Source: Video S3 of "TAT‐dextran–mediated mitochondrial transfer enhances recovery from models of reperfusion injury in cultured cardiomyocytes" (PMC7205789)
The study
The authors test ways of delivering mitochondria to cells damaged by oxidative stress, a culture model of reperfusion injury. They compare adding isolated mitochondria to cells with co-culturing damaged cells alongside healthy donor cells.

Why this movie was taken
It belongs to the co-culture experiments. Human uterine endometrial gland-derived mesenchymal cells (EMCs) with GFP-labelled mitochondria (green) were stressed with hydrogen peroxide, washed, and cultured with untreated mesenchymal cells (MSCs) with DsRed-labelled mitochondria (red). Mitochondrial DNA was added to the medium as a damage signal (DAMP). The blue label is not explained in the text. Single panel, fluorescence over a transmitted-light-like background. The printed clock runs from 0 to 23 h of a 24 h recording, one frame every 30 min. Printed scale bar 250 µm. The file has no descriptive caption; Videos S2 and S3 both appear to show this co-culture condition.

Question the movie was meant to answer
Do labelled mitochondria pass between the two cell populations, if so in which direction, and how do the cells of each population fare over the recording?

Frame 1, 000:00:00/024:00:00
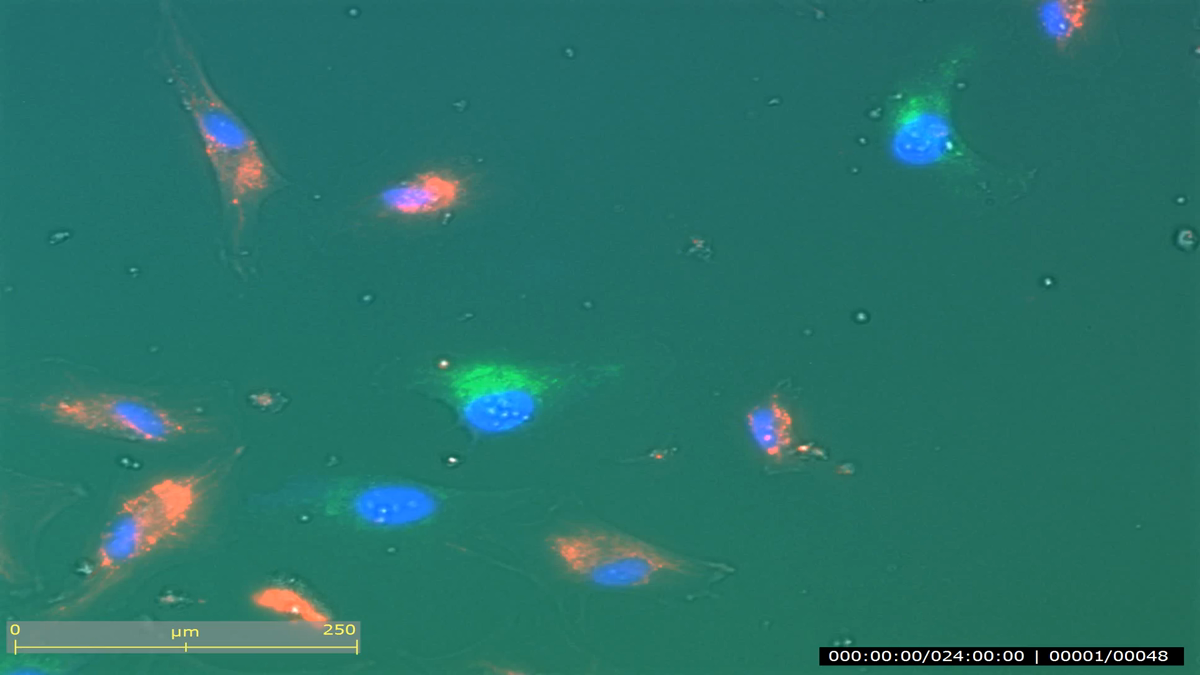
Two mesenchymal populations share this dish: EMCs with GFP-labelled mitochondria, stressed with peroxide, and unstressed MSCs with DsRed-labelled mitochondria. Mitochondria normally form a motile network carried along microtubules. In other co-cultures, they also pass between cells through tunnelling nanotubes, in shed vesicles or by cell fusion, often from healthy to injured cells. Peroxide damages mitochondria, and free mitochondrial DNA can act as a danger signal, so the test is whether injury draws in donor mitochondria or makes damaged cells give theirs away.

At the start the labels sit in separate cells, with no clear double-labelled cell. The EMCs are attached, their GFP gathered beside the nucleus and much weaker in one cell, perhaps from low expression or damage. Their nuclei, probably marked by a DNA dye, are larger and brighter than those of the MSCs. Most MSCs are spread or spindle-shaped with granular DsRed around the nucleus, but a few are compact, so even the donors are not uniformly healthy, or some are still spreading.

Cells are sparse and few touch, so contact-based transfer would first need migration or long protrusions. Some debris carries DsRed, including a particle beside the central EMC, so later DsRed inside an EMC could also reflect uptake of cell fragments.

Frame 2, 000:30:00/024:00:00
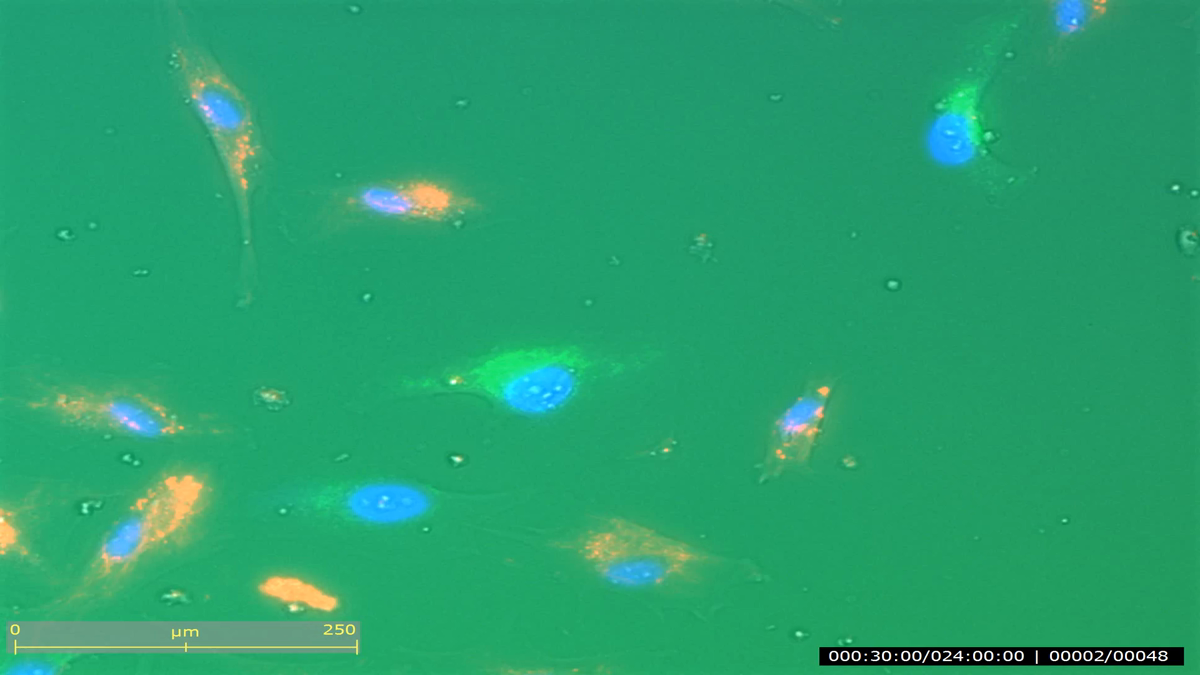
The EMCs can still move despite the peroxide treatment. Against the nearly stationary debris, the central EMC's nucleus shifts about 25 µm in 30 min and the upper EMC's nearly as far, so both probably retain working actomyosin and enough ATP. The weakly labelled EMC barely moves. In the central EMC, GFP-labelled mitochondria now extend into a narrow process on the side the nucleus moved away from, perhaps a trailing tail.

That process overlaps the DsRed-bearing particle, which has shifted slightly, so the cell may be tugging it. It could be stuck to the surface; uptake is not shown.

The MSCs are remodelling too: the small one beside debris has elongated, which fits continued spreading, and the upper spindle cell has a longer tail. One compact MSC has not spread.

No transfer is evident. GFP-channel background rose even in cell-free areas, so the MSCs' altered hue is not evidence of acquired GFP mitochondria.

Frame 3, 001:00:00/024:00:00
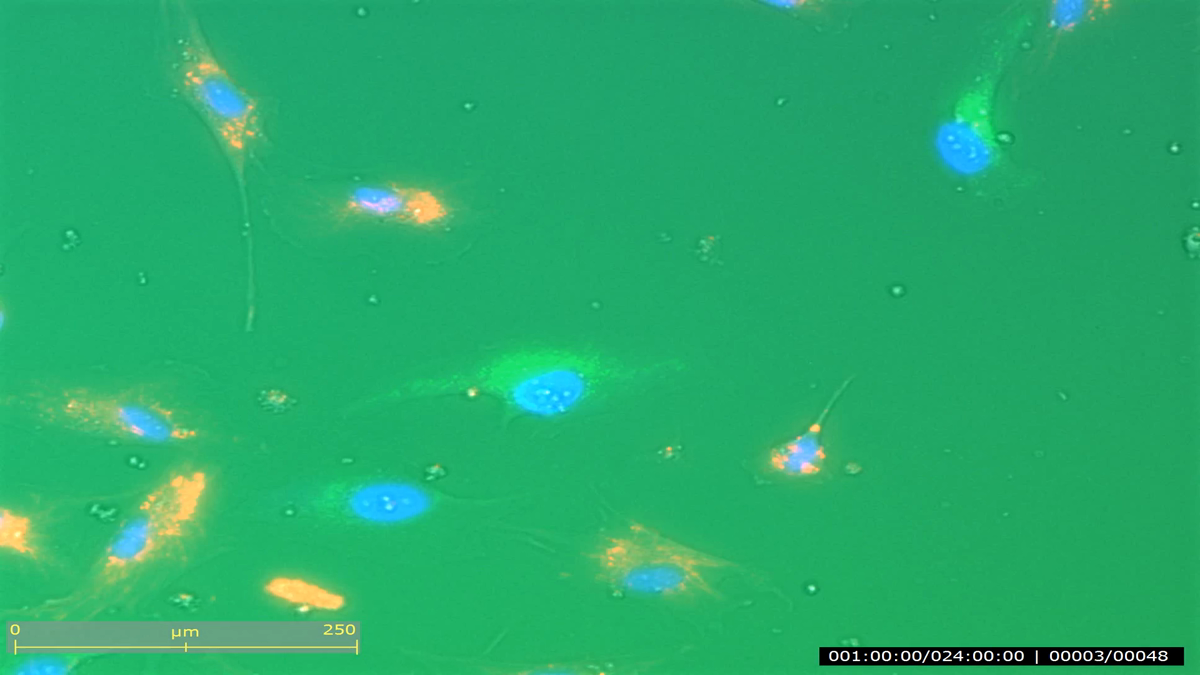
The MSCs are migrating, not just spreading. The small MSC's nucleus moved about 30 µm while its body became compact, leaving a thin tail anchored near its former upper end. This suggests that the body contracted faster than the rear adhesion released, so its earlier elongation is better read as part of a migration cycle. Its DsRed-labelled mitochondria mostly travelled with the body. The tail reaches no EMC, so it is probably a retraction tail, not a transfer bridge. The upper spindle MSC likewise has a longer, thinner tail, with its mitochondria now drawn closer to the nucleus.

The central EMC has nearly paused, and GFP now reaches into processes on both sides, as if the cell is polarised along both directions. The DsRed-bearing particle moved roughly 10 µm toward its nucleus, beyond the drift of nearby debris. That favours attachment to the EMC over the plastic, though uptake is still unproven.

The weakly labelled EMC and the compact MSC scarcely changed, and no transfer is visible.

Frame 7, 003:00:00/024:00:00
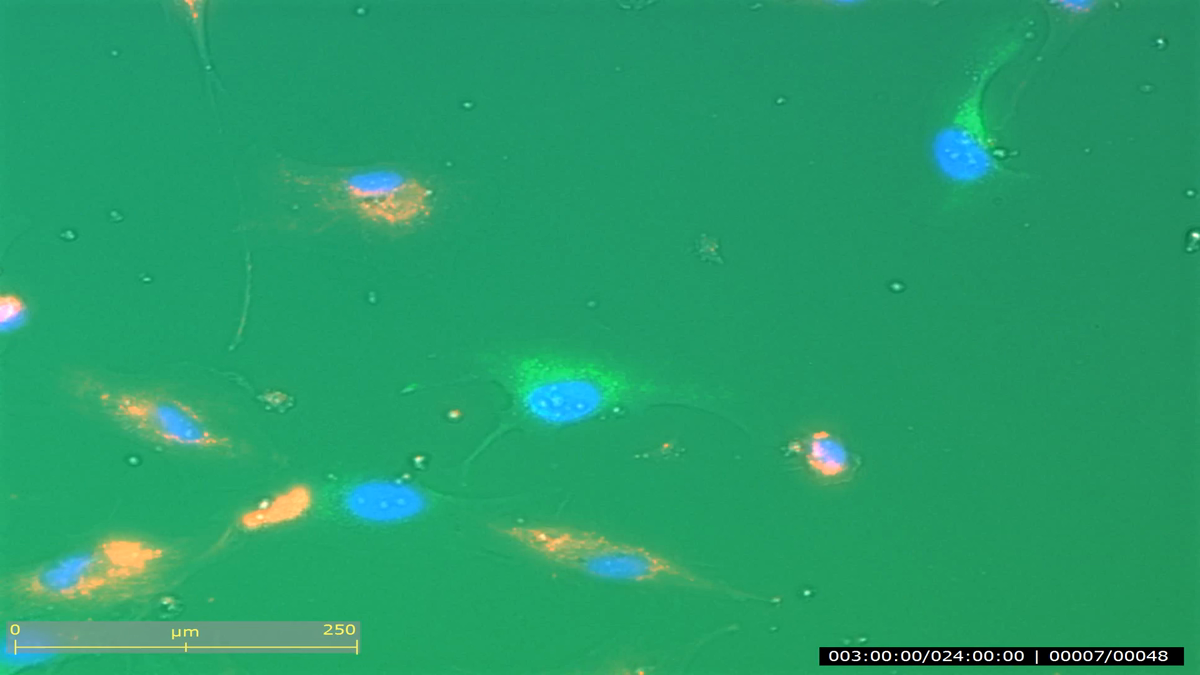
The donors and the weakly labelled EMC are now coming into contact range. The compact DsRed-rich body jumped at least 60 µm within a single 30 min interval, bent, and now lies against or almost against that EMC's edge. So abrupt a move suggests it detached and drifted or was pulled by a process. Because no nucleus is evident, it could be a donor cytoplast or dying cell rather than the healthy, unspread MSC assumed earlier. No DsRed appears inside the EMC, so this is proximity, not transfer. Another donor has been in view at the field's edge since 2:00, rounded, with dense DsRed packed against its nucleus, so some unstressed cells may also be failing.

The upper spindle MSC migrated out of view at about 50 µm/h, stretching its still-anchored tail. The small MSC released its tail but stayed rounded, so it may be stressed. The lower MSC has elongated, pointing toward the weak EMC.

The central EMC is repolarising: its old process thinned, while another extends toward the weak EMC. The DsRed-bearing particle was left outside as that edge withdrew, which argues against uptake; any earlier attachment was temporary.

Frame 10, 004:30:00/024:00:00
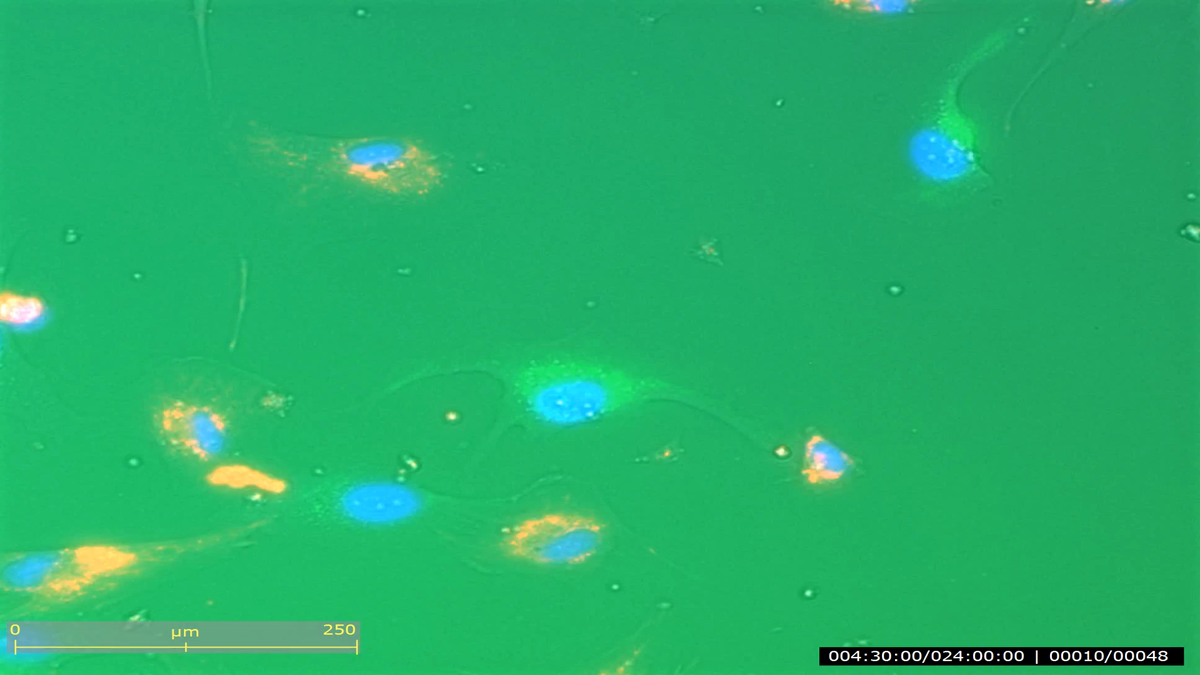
The two populations are now coming within reach of each other through processes, but no donor mitochondria visibly enter an EMC. The central EMC withdrew its lower process, kept a broad one on the side away from the small MSC, and extended a thin one that now ends at or beside that MSC. The MSC has turned angular, which suggests it is still adherent. The lower MSC contracted its tail, advanced about 40 µm and re-spread beside the weak EMC's process, where it may overlap it.

The DsRed-rich body pivoted and moved about 30 µm off the weak EMC toward the left-hand MSC, leaving no obvious DsRed behind, so the earlier contact produced no visible handover. The lower-left MSC's process, aimed at that EMC, lengthened as its nucleus moved away, so it is probably a trailing tail rather than a targeted bridge.

The departed MSC's tail has broken, stranding a fragment. Such remnants could later be taken up. The higher GFP-channel background in this frame prevents reading GFP gain.

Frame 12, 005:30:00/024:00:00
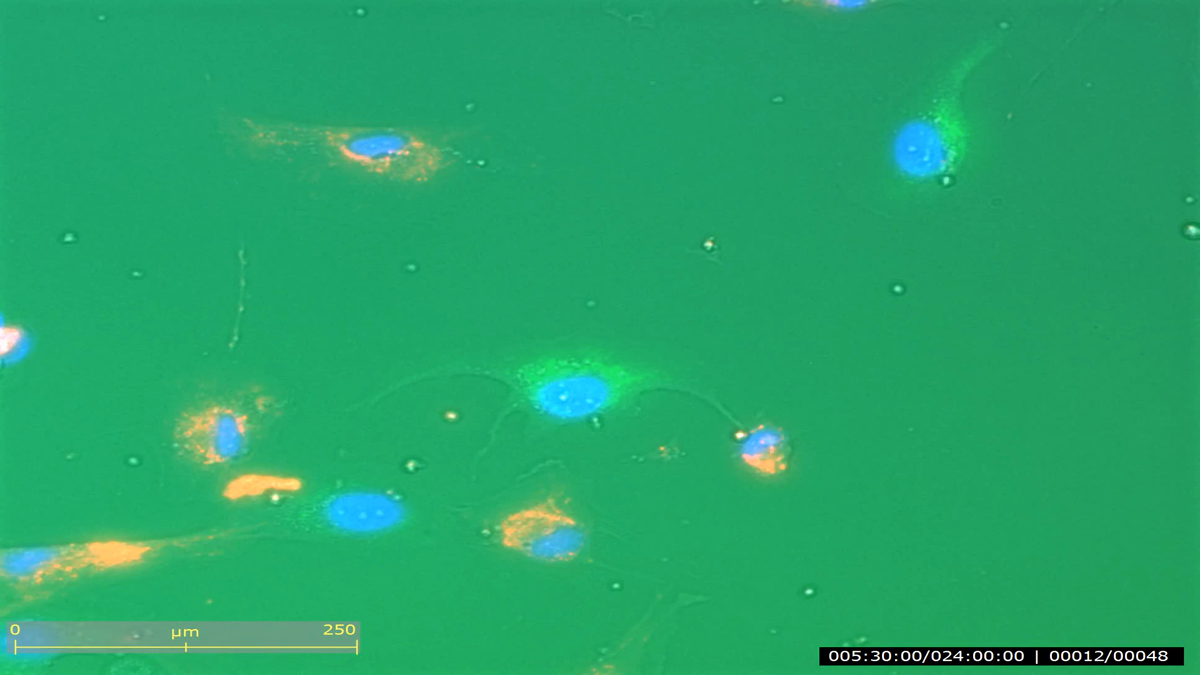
The central EMC and the small MSC now seem to be mechanically linked. The MSC moved about 45 µm toward the EMC, mostly in the first half hour, while the EMC's nucleus stayed nearly still and its process shortened and thinned. The particle at the process tip travelled with the MSC, so the EMC may be reeling it in, although the MSC could be crawling along the process. The MSC has rounded but keeps its DsRed; none appears in the process, so contact still has not become visible transfer.

The weak EMC moved toward the DsRed-rich body, which shifted back with the left-hand MSC, roughly halving the gap. The lower-left MSC's mitochondrial mass moved about 10 µm into its process while its nucleus stayed put, weakening my trailing-tail reading; this could be repolarisation rather than donation.

The stranded tail fragment has become beaded, probably as its membrane and cytoskeleton break down.

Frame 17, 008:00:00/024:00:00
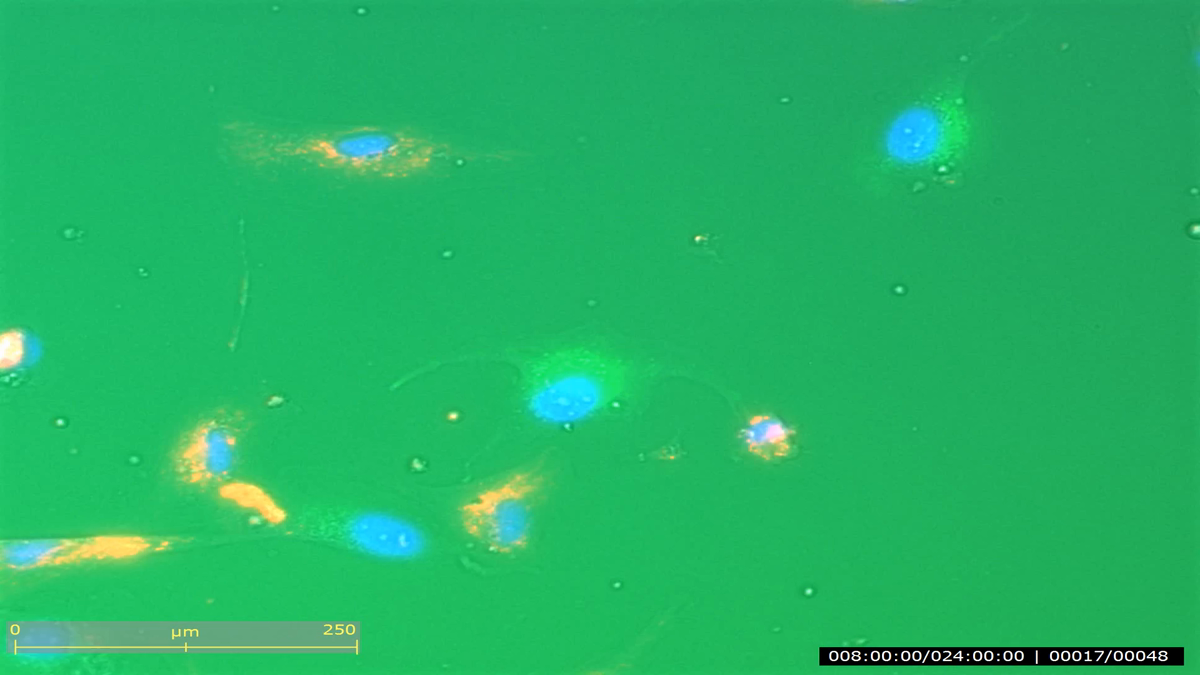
The EMC–MSC contacts persist without visible mitochondrial transfer, and the tethered MSC is behaving more like an active, pulling cell than a passive load. The small MSC elongated away from the central EMC until 7:30, then recoiled about 20 µm toward the EMC's process within 30 min and rounded up. The EMC's nucleus barely moved, so the MSC's far adhesion probably failed under tension. That tempers my reeling-in reading. Its paler nucleus may simply be overlain by gathered mitochondria, so it does not establish death.

The weak EMC shifted about 20 µm in the first hour and the DsRed-rich body followed it by almost as much, as if the two were stuck together or pulled alike. From 7:00 the body drew back about 20 µm with the left-hand MSC while the EMC stayed, so its GFP-bearing tail now spans to the body's tip. The lower-left MSC's process reaches the same place, with a DsRed speck at or near its tip; none is evident farther along the EMC's tail. The bright streak over the EMC's nucleus could be debris the cell has picked up, rather than altered chromatin.

The lower MSC approached this EMC by about 35 µm, mitochondria leading its nucleus. The upper EMC shortened its tail, so stressed cells remain contractile. The jump in GFP-channel background again prevents judging GFP gain.

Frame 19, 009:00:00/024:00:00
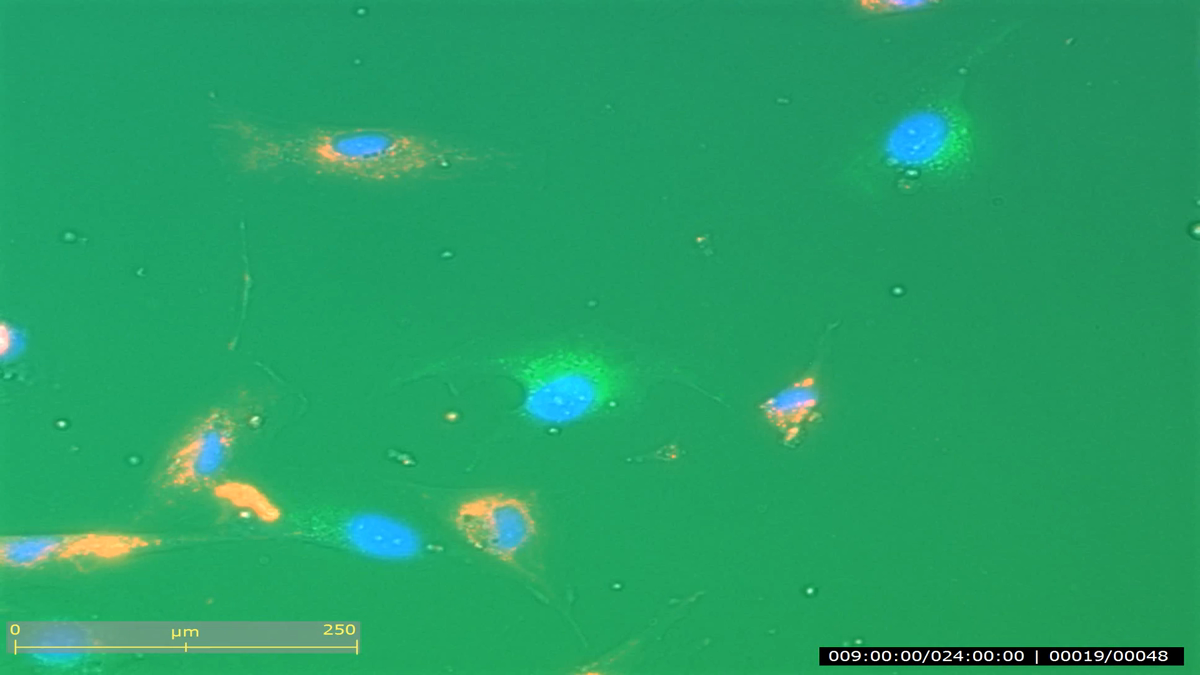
The small MSC has left the central EMC without visible mitochondrial exchange. Over the hour it moved about 30 µm away and re-elongated, with a thin process now extending from its far side. The EMC's process stayed behind with a gap between them, so the tether probably gave way. No DsRed is evident in that process. The MSC's nucleus is distinct again as its mitochondria spread out, which supports the overlay reading and argues against death.

The lower MSC repolarised with its nucleus almost still: its mitochondria shifted from the side facing the central EMC to the side facing the weak EMC, while a long process grew the opposite way. That process approaches another DsRed-bearing cell entering the field, so its protrusions do not consistently target injured cells.

The weak EMC stayed near the DsRed-rich body without gaining visible DsRed. The bright material over its nucleus has moved beyond the nuclear edge, confirming it was not chromatin. GFP-channel background fell, so the EMCs' sharper GFP granules need not mean mitochondrial fragmentation.

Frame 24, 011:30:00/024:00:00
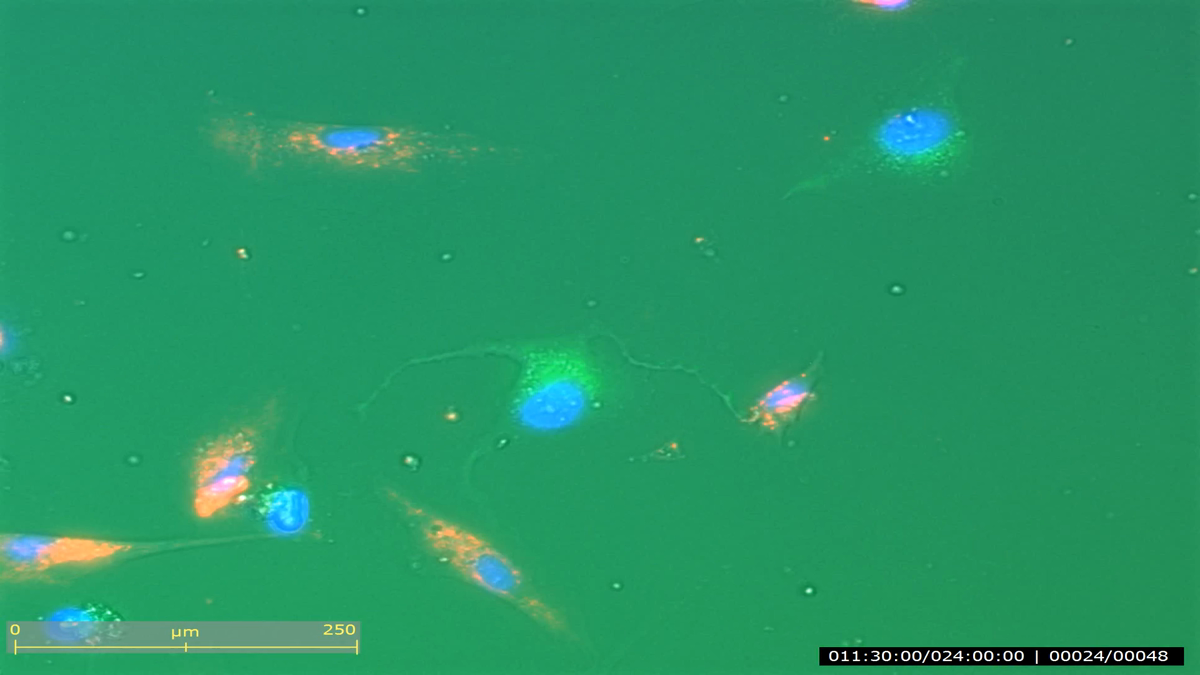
Two peroxide-stressed EMCs have collapsed, probably by apoptosis. Between 9:00 and 9:30 the weakly labelled EMC detached its front, retracted about 55 µm toward its tail anchorage, and became a rounded, blebbing body with a smaller, brighter, uneven nucleus. It neither divided nor re-spread over two hours, so mitotic rounding is unlikely. Its GFP is concentrated in clumps, probably from compaction rather than new mitochondria. The lower-left EMC rounded similarly between 10:00 and 10:30. Delayed peroxide injury is a likely cause, but an unstressed MSC at the field's upper edge also rounded in that half hour, its DsRed packed over its nucleus, so peroxide need not explain every collapse.

The DsRed-rich body touched the dying EMC, but the left-hand MSC then drew it away and now overlaps it, which could be early engulfment or mere overlap. Either way, DsRed moved toward another donor, with none evident in the EMC.

The central and upper EMCs survive and extend processes. One from the central EMC has re-reached the small MSC and looks slack, carrying no visible DsRed. The lower MSC moved away as a spindle, and the stranded tail rolled up into a DsRed particle, available for uptake.

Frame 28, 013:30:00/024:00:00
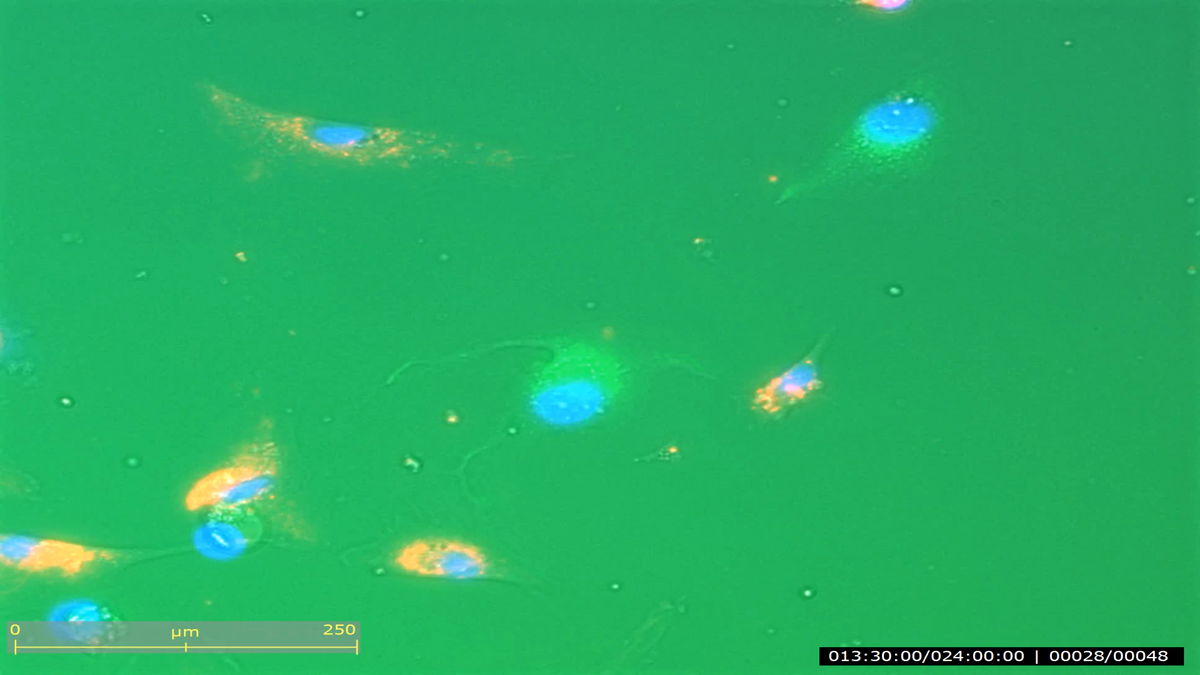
The dying weak EMC is entering a late stage of collapse. Its nucleus has become a smooth disc, and a pale, swollen bleb has appeared beside it, suggesting membrane detachment from the cortex and perhaps secondary necrosis. The corpse moved about 50 µm, fastest in the last half hour, swinging around GFP-bearing clumps that stayed against the left-hand MSC. It is probably stuck to this donor, which has spread a DsRed-bearing lamella alongside it. That could be early clearance, but no GFP is clearly inside the MSC, and the raised GFP-channel background obscures faint gain. The DsRed-rich body now looks continuous with that MSC, favouring engulfment or fusion over simple overlap.

The central EMC's process let go of the small MSC by about 12:30 and shortened, with no visible DsRed left behind. A drifting DsRed particle now touches or nearly touches this EMC, so uptake remains possible but unseen. The upper EMC remains motile. The lower MSC retracted, re-extended, then became compact, so it is still contractile.

